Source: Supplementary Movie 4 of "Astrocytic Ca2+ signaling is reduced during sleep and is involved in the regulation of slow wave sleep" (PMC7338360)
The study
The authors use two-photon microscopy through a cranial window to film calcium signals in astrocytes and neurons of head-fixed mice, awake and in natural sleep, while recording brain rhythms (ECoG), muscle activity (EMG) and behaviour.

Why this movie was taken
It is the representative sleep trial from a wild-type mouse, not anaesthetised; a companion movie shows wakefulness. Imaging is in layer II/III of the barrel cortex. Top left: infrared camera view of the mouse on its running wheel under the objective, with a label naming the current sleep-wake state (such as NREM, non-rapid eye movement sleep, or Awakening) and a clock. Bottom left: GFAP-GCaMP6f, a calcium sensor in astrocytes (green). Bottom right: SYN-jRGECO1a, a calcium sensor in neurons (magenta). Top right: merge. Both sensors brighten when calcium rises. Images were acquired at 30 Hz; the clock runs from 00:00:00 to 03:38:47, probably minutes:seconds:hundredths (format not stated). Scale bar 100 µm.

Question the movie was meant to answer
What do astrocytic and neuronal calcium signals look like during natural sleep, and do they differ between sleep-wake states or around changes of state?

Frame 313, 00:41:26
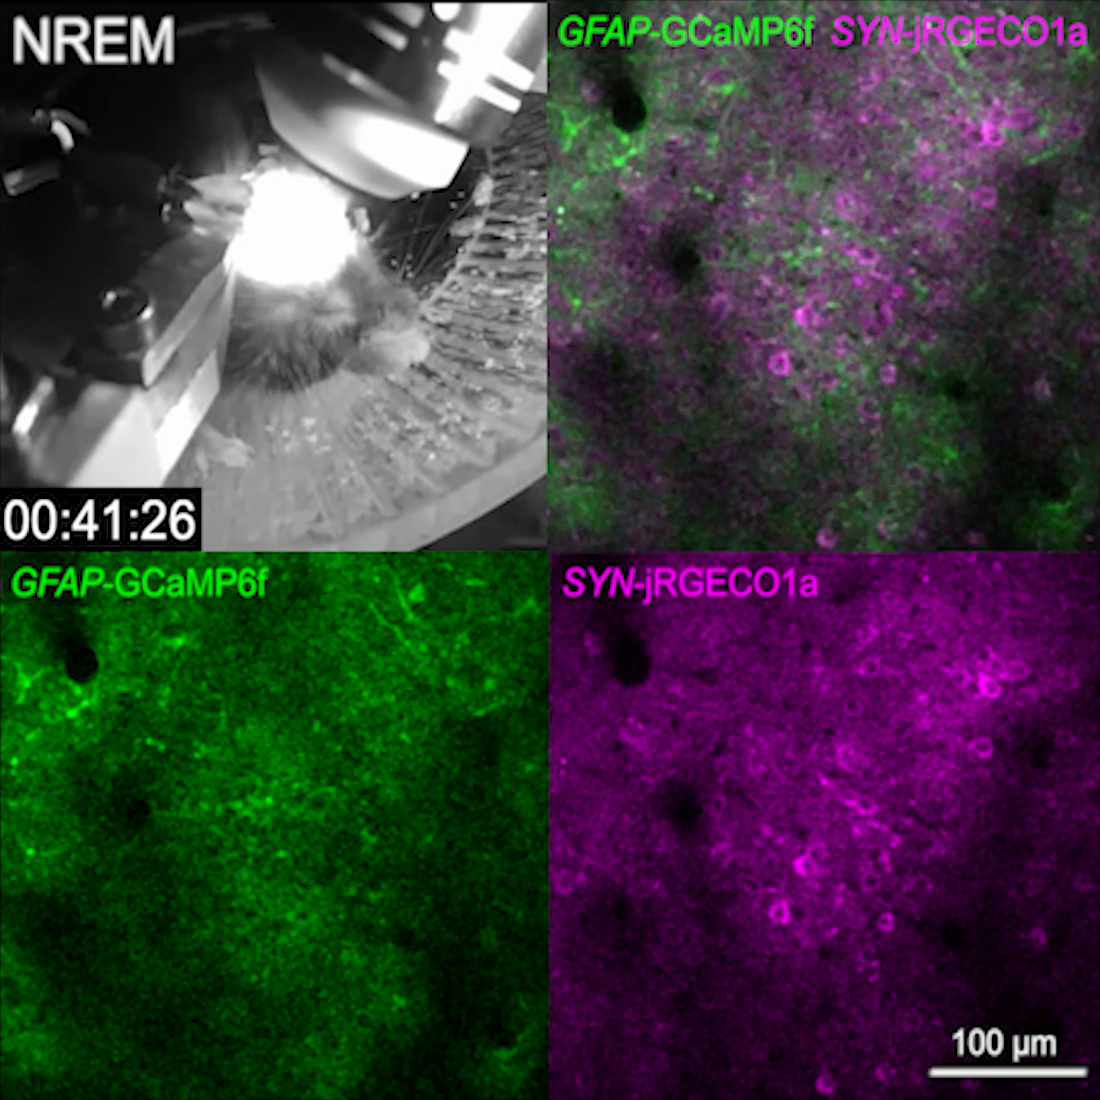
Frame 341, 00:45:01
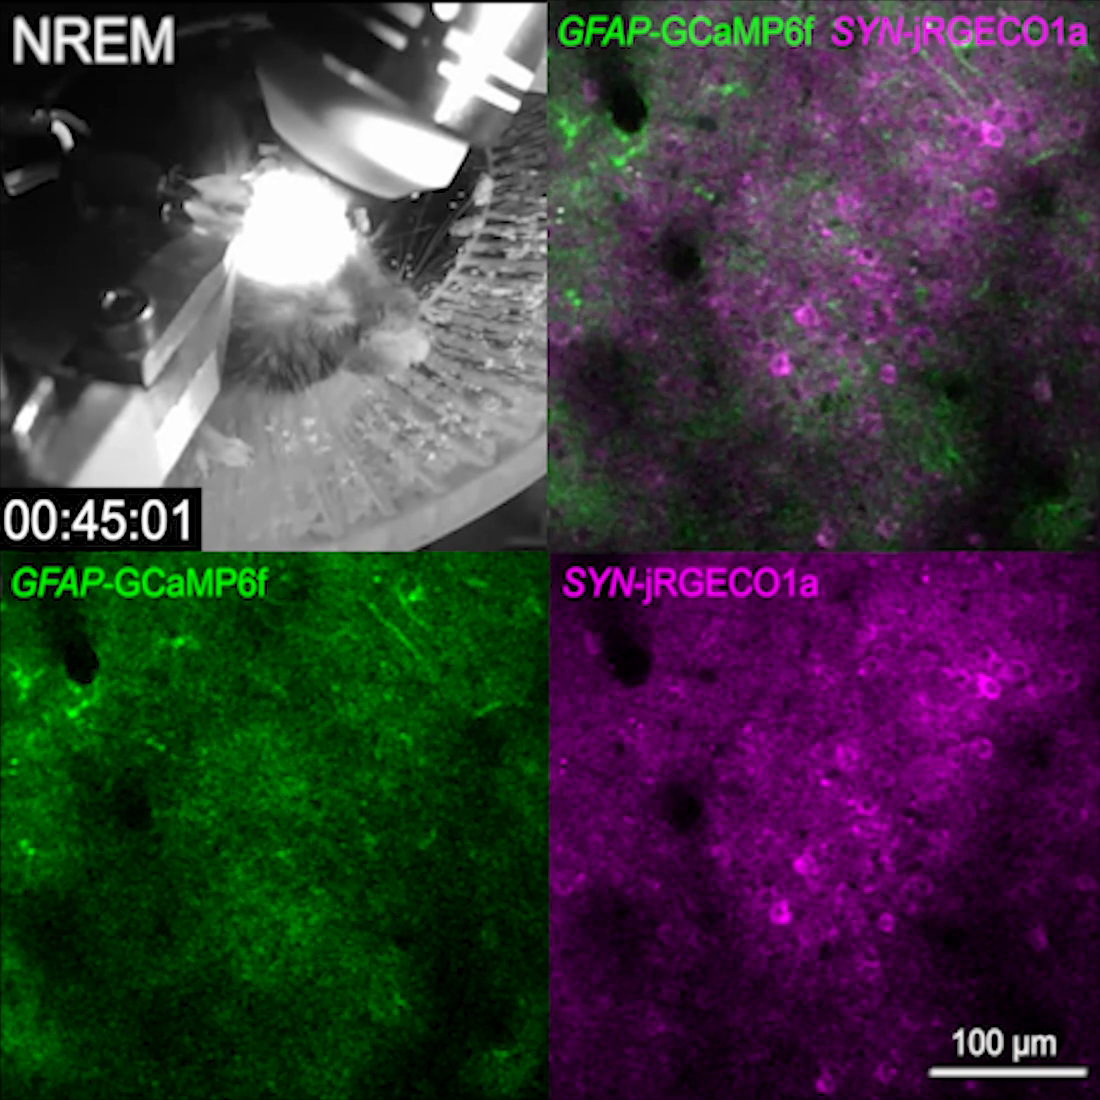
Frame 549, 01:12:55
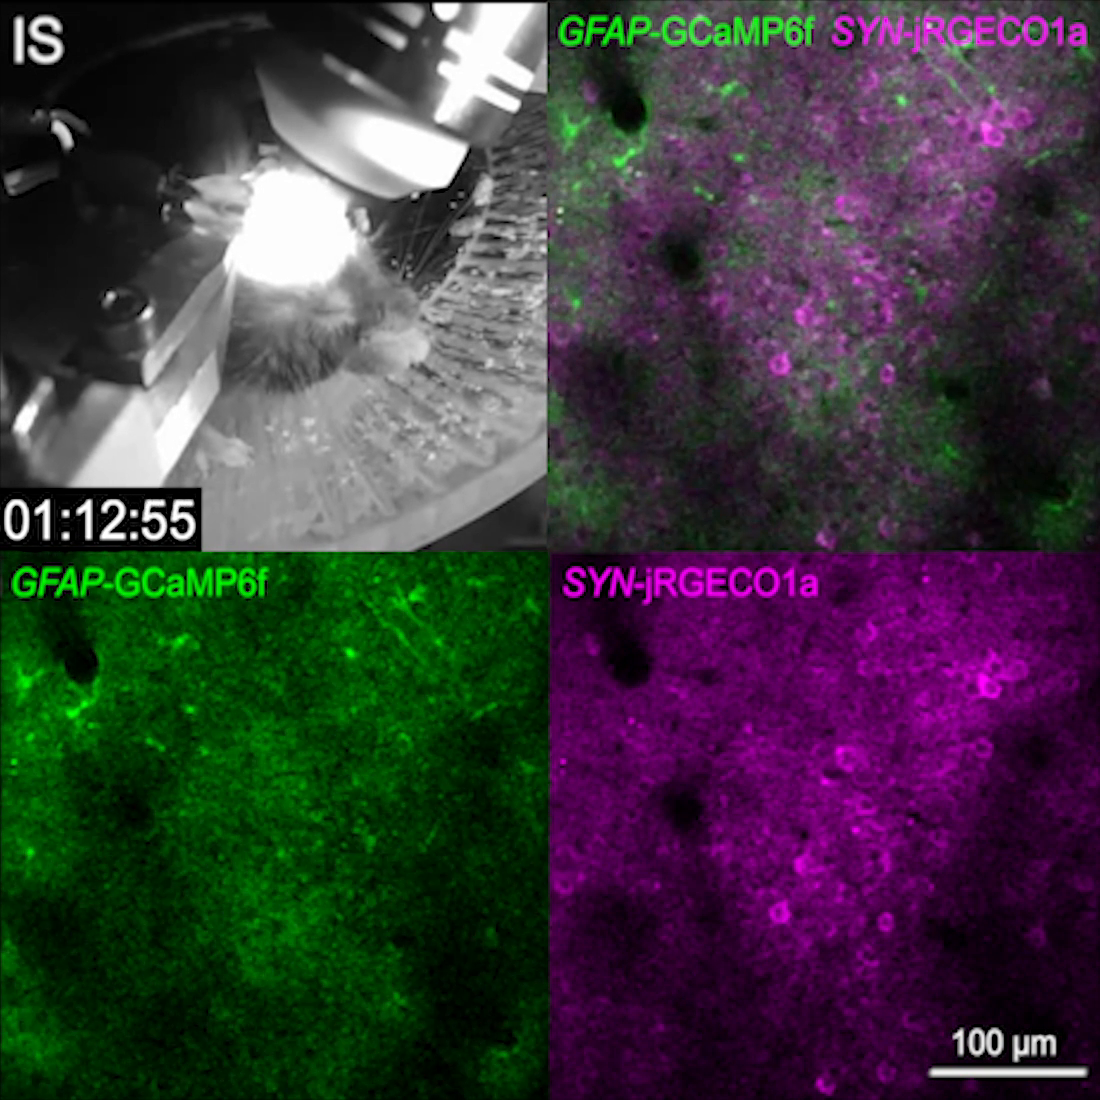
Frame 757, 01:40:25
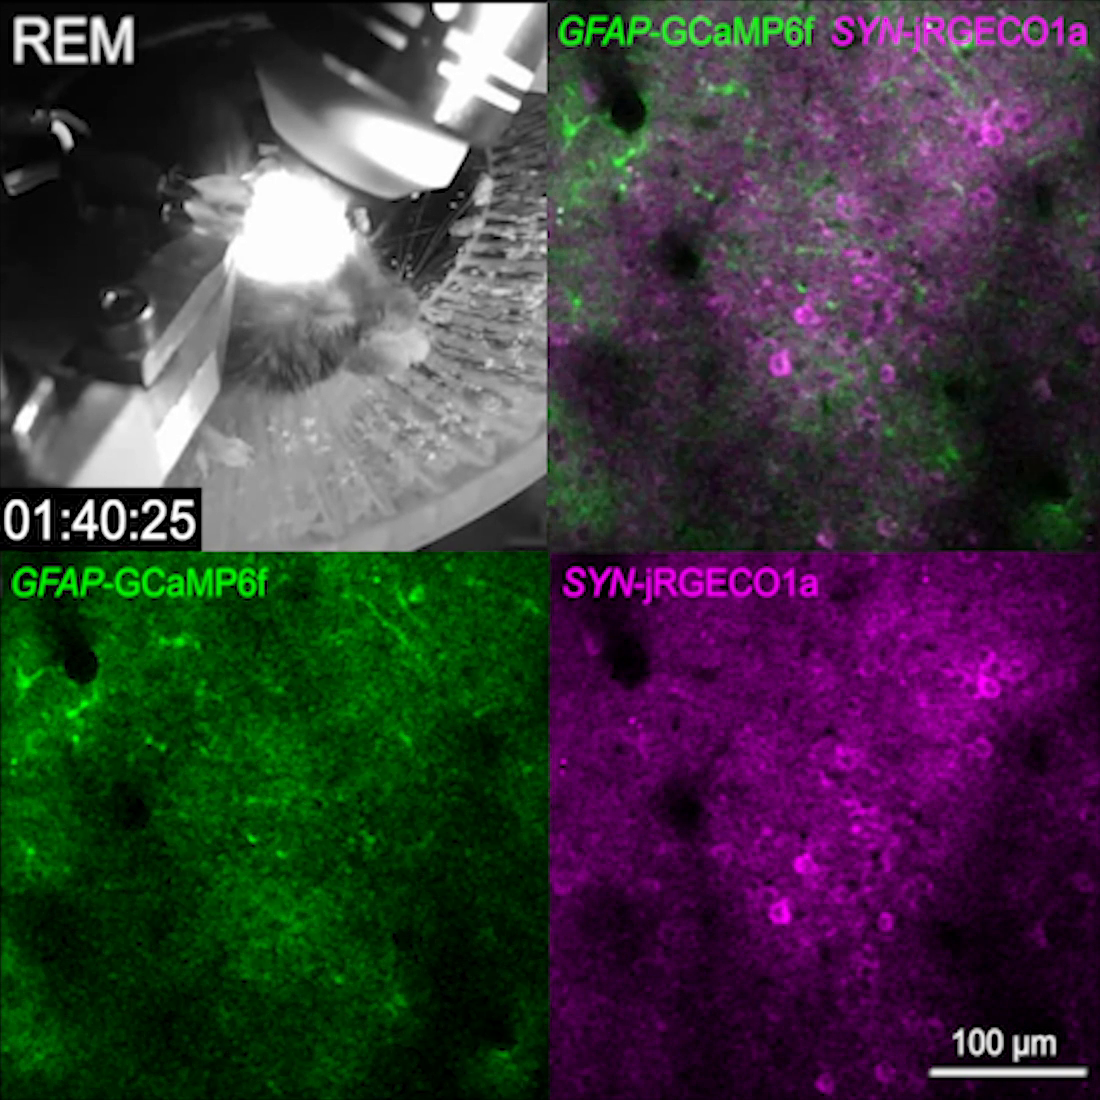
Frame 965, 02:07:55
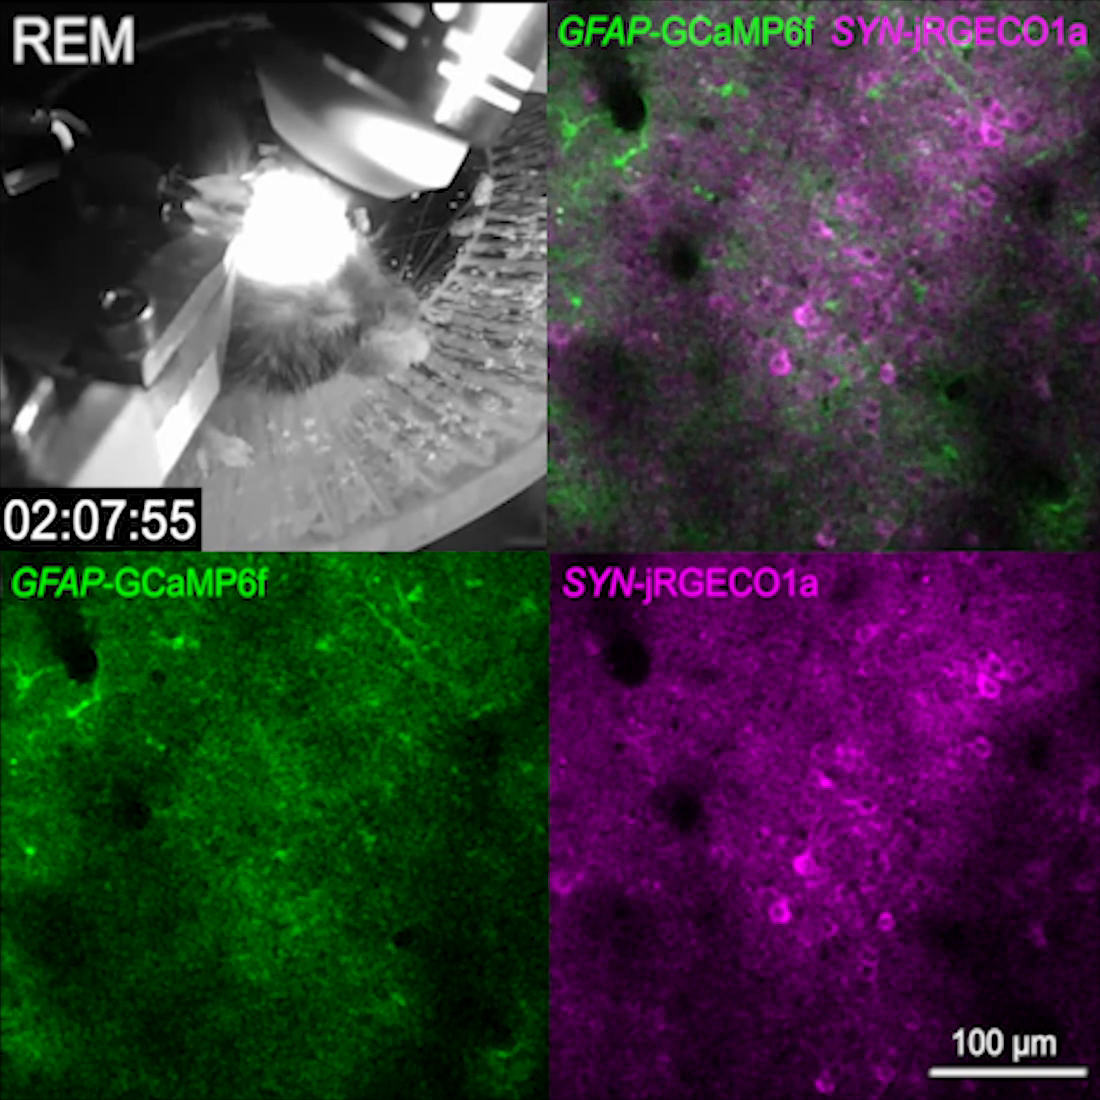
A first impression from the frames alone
The central patches that lead the waking wave appear to be the sites that signalled during sleep. Seen: one of the first strong wave clusters (02:54:09) lies, by eye in the close-ups, within roughly 10 µm of the REM segment bright at 02:23:51, which the notes describe firing twice. It is also close to a spot at 02:48:58 and to the patch that brightened in the weak NREM rise at 00:41:26. The neighbouring leading cluster, nearer the second vessel, overlaps a REM spot at 02:17:29. The notes treat these as separate events. Inference: some process segments may be standing low-threshold sites (dense IP3 receptors, loaded stores, noradrenergic varicosities nearby) that fire alone in sleep and first when a global signal arrives. Chance overlap is possible because the clusters are wide and this part of the mesh is the best lit.

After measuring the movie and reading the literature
Sleep-signal spots do not clearly lead waking
In this one awakening, only one of five spots singled out as active in sleep lay inside a patch that led the astrocyte calcium wave, about what chance closeness would give, although broader neighbourhoods that flickered more in sleep did tend to join the wave slightly sooner.

Astrocytes in this sleeping mouse flicker in small spots, and then most of the well-labelled field lights up on waking from REM sleep. The reader proposed that the central patches leading this wave are the spots that signalled during sleep. The test that would decide it, the same leading sites over several awakenings, cannot be run: there is one awakening. I also did not plant artificial hotspots to measure power, so a small same-site effect is not excluded.

The ingredients are real. The image is steady to 0.3 pixel and the wave is clear. But only 1 of 5 named spots lies inside a leading patch, the weak companion of the frame 1084 spot. The spot at 1036 is early; the other three are not. The main 1084 spot, which fires strongly twice, is 10 µm from the nearest leading pixel and shows no rise at frame 1309. The largest first leader is at upper right, not in the centre.

Closeness is expected. A random central point has one of 455 isolated sleep events within 10 µm in 91% of cases, and 0 of 30 leading-site tests reach p<0.05 against brightness-matched points.

A weak coarse link exists and speaks partly against a pure chance reading. Blocks with more sleep events join earlier (partial rho -0.19 to -0.34), and the earliest pixels hold somewhat more events than their area share in both movies. Shifting events 5-10 µm changes nothing; shifting 12-25 µm is borderline (p 0.03 in one model, 0.08 in another); shifting 30-50 µm matters here (p 0.011-0.018; 0.07-0.10 s, below the 0.4 s sampling) but not significantly in the awake movie (p 0.11-0.14). Block correlations repeat there (-0.35). Events after waking predict onset at least as well as sleep events, and the link fades when late-rising pixels are removed. Start order hardly repeats between two rises in either movie (rho 0.18, p 0.05; 0.05, p 0.39).

My best reading is chance closeness on a coarse map of active tissue. What that map consists of is untested. Process-before-soma timing is plausible, since the source finds more events in processes and another group finds arborisations lead somata, but I did not segment somata. Receptors, stores and varicosities cannot be seen.

The source paper measures overlap of active areas and awakening timing; in what I read I found no onset map. Figs 1, 2, 6-9 and most supplementary figures were not opened. Shared spontaneous and evoked hotspots and hotspot maps stable across rest and running are already published, leaving only the weak coarse ordering as new.

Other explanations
1. Standing low-threshold segments: about 12%. For: coarse link and enrichment above; 1 of 5 spots in a leader. Against: no same-site effect; the strongest twice-firing REM spot does not lead; REM events alone not significant (-0.12 to -0.16); NREM-rise events show no advantage; start order hardly repeats between the NREM rise and waking (rho 0.18, p 0.05; 0.13 by half-rise) or between two rises in Movie 3 (0.05, p 0.39). IP3 receptor density, stores and varicosities are not visible here.
2. Compartment timing (processes active in sleep and early, somata quiet and late): a possible content of the coarse map, not separable from the best explanation. For: source Fig. 3b has more process than soma events; PMC11649242 has arborisations before somata; the link shrinks to -0.05 to -0.15, not significant, when late pixels are removed, though that removal selects on the outcome. Untested: somata not segmented.
3. Brightness or display artefact: about 15%. For: absolute-threshold onset follows amplitude (rho -0.68). Against: amplitude-normalised onset with brightness covariates keeps the coarse link. Compressed 8-bit data leave room.

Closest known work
Nearest: PMC4632942 (opened at keyword passages): awake mouse visual cortex; evoked and spontaneous astrocyte hotspot maps correlate significantly in 15 of 37 cells; clustering survives tetrodotoxin. Same: evoked and spontaneous activity share sites. Differs: visual stimulus; no sleep, awakening or onset order.
PMC8827655 (opened at passages): hotspot maps stable (r 0.61 within a recording, 0.50 rest vs run, 0.28 over days). Differs: no sleep, no onset order.
PMC11649242 (opened at passages): sensory responses begin in arborisations before somata. Differs: no prior-event map.
PMC8302619 (opened at passages): immobile KRAP-tethered IP3 receptor clusters host puffs and are needed for global signals. Differs: cell lines.
PMC7338360 (source, passages): low overlap, no onset map found.
Left as new: only the weak coarse link between prior event density and recruitment order at one awakening. Abstract openings only: PMC5702060, PMC7253181, PMC11089000, PMC7968927.

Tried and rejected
Absolute-threshold onset as main measure: tracks amplitude (rho -0.68). Borderline 12-25 µm result (p 0.03-0.04) became 0.08-0.09 when the baseline-noise term was dropped; not treated as robust either way. NREM-rise events alone: no advantage. REM events alone: not significant. Main 1084 spot as a leader: rejected. Drift as a cause: rejected. The block script failed on syntax and was rerun. Not run: planted-hotspot power test, soma segmentation, analysis of every frame. P values are uncorrected for many tests.

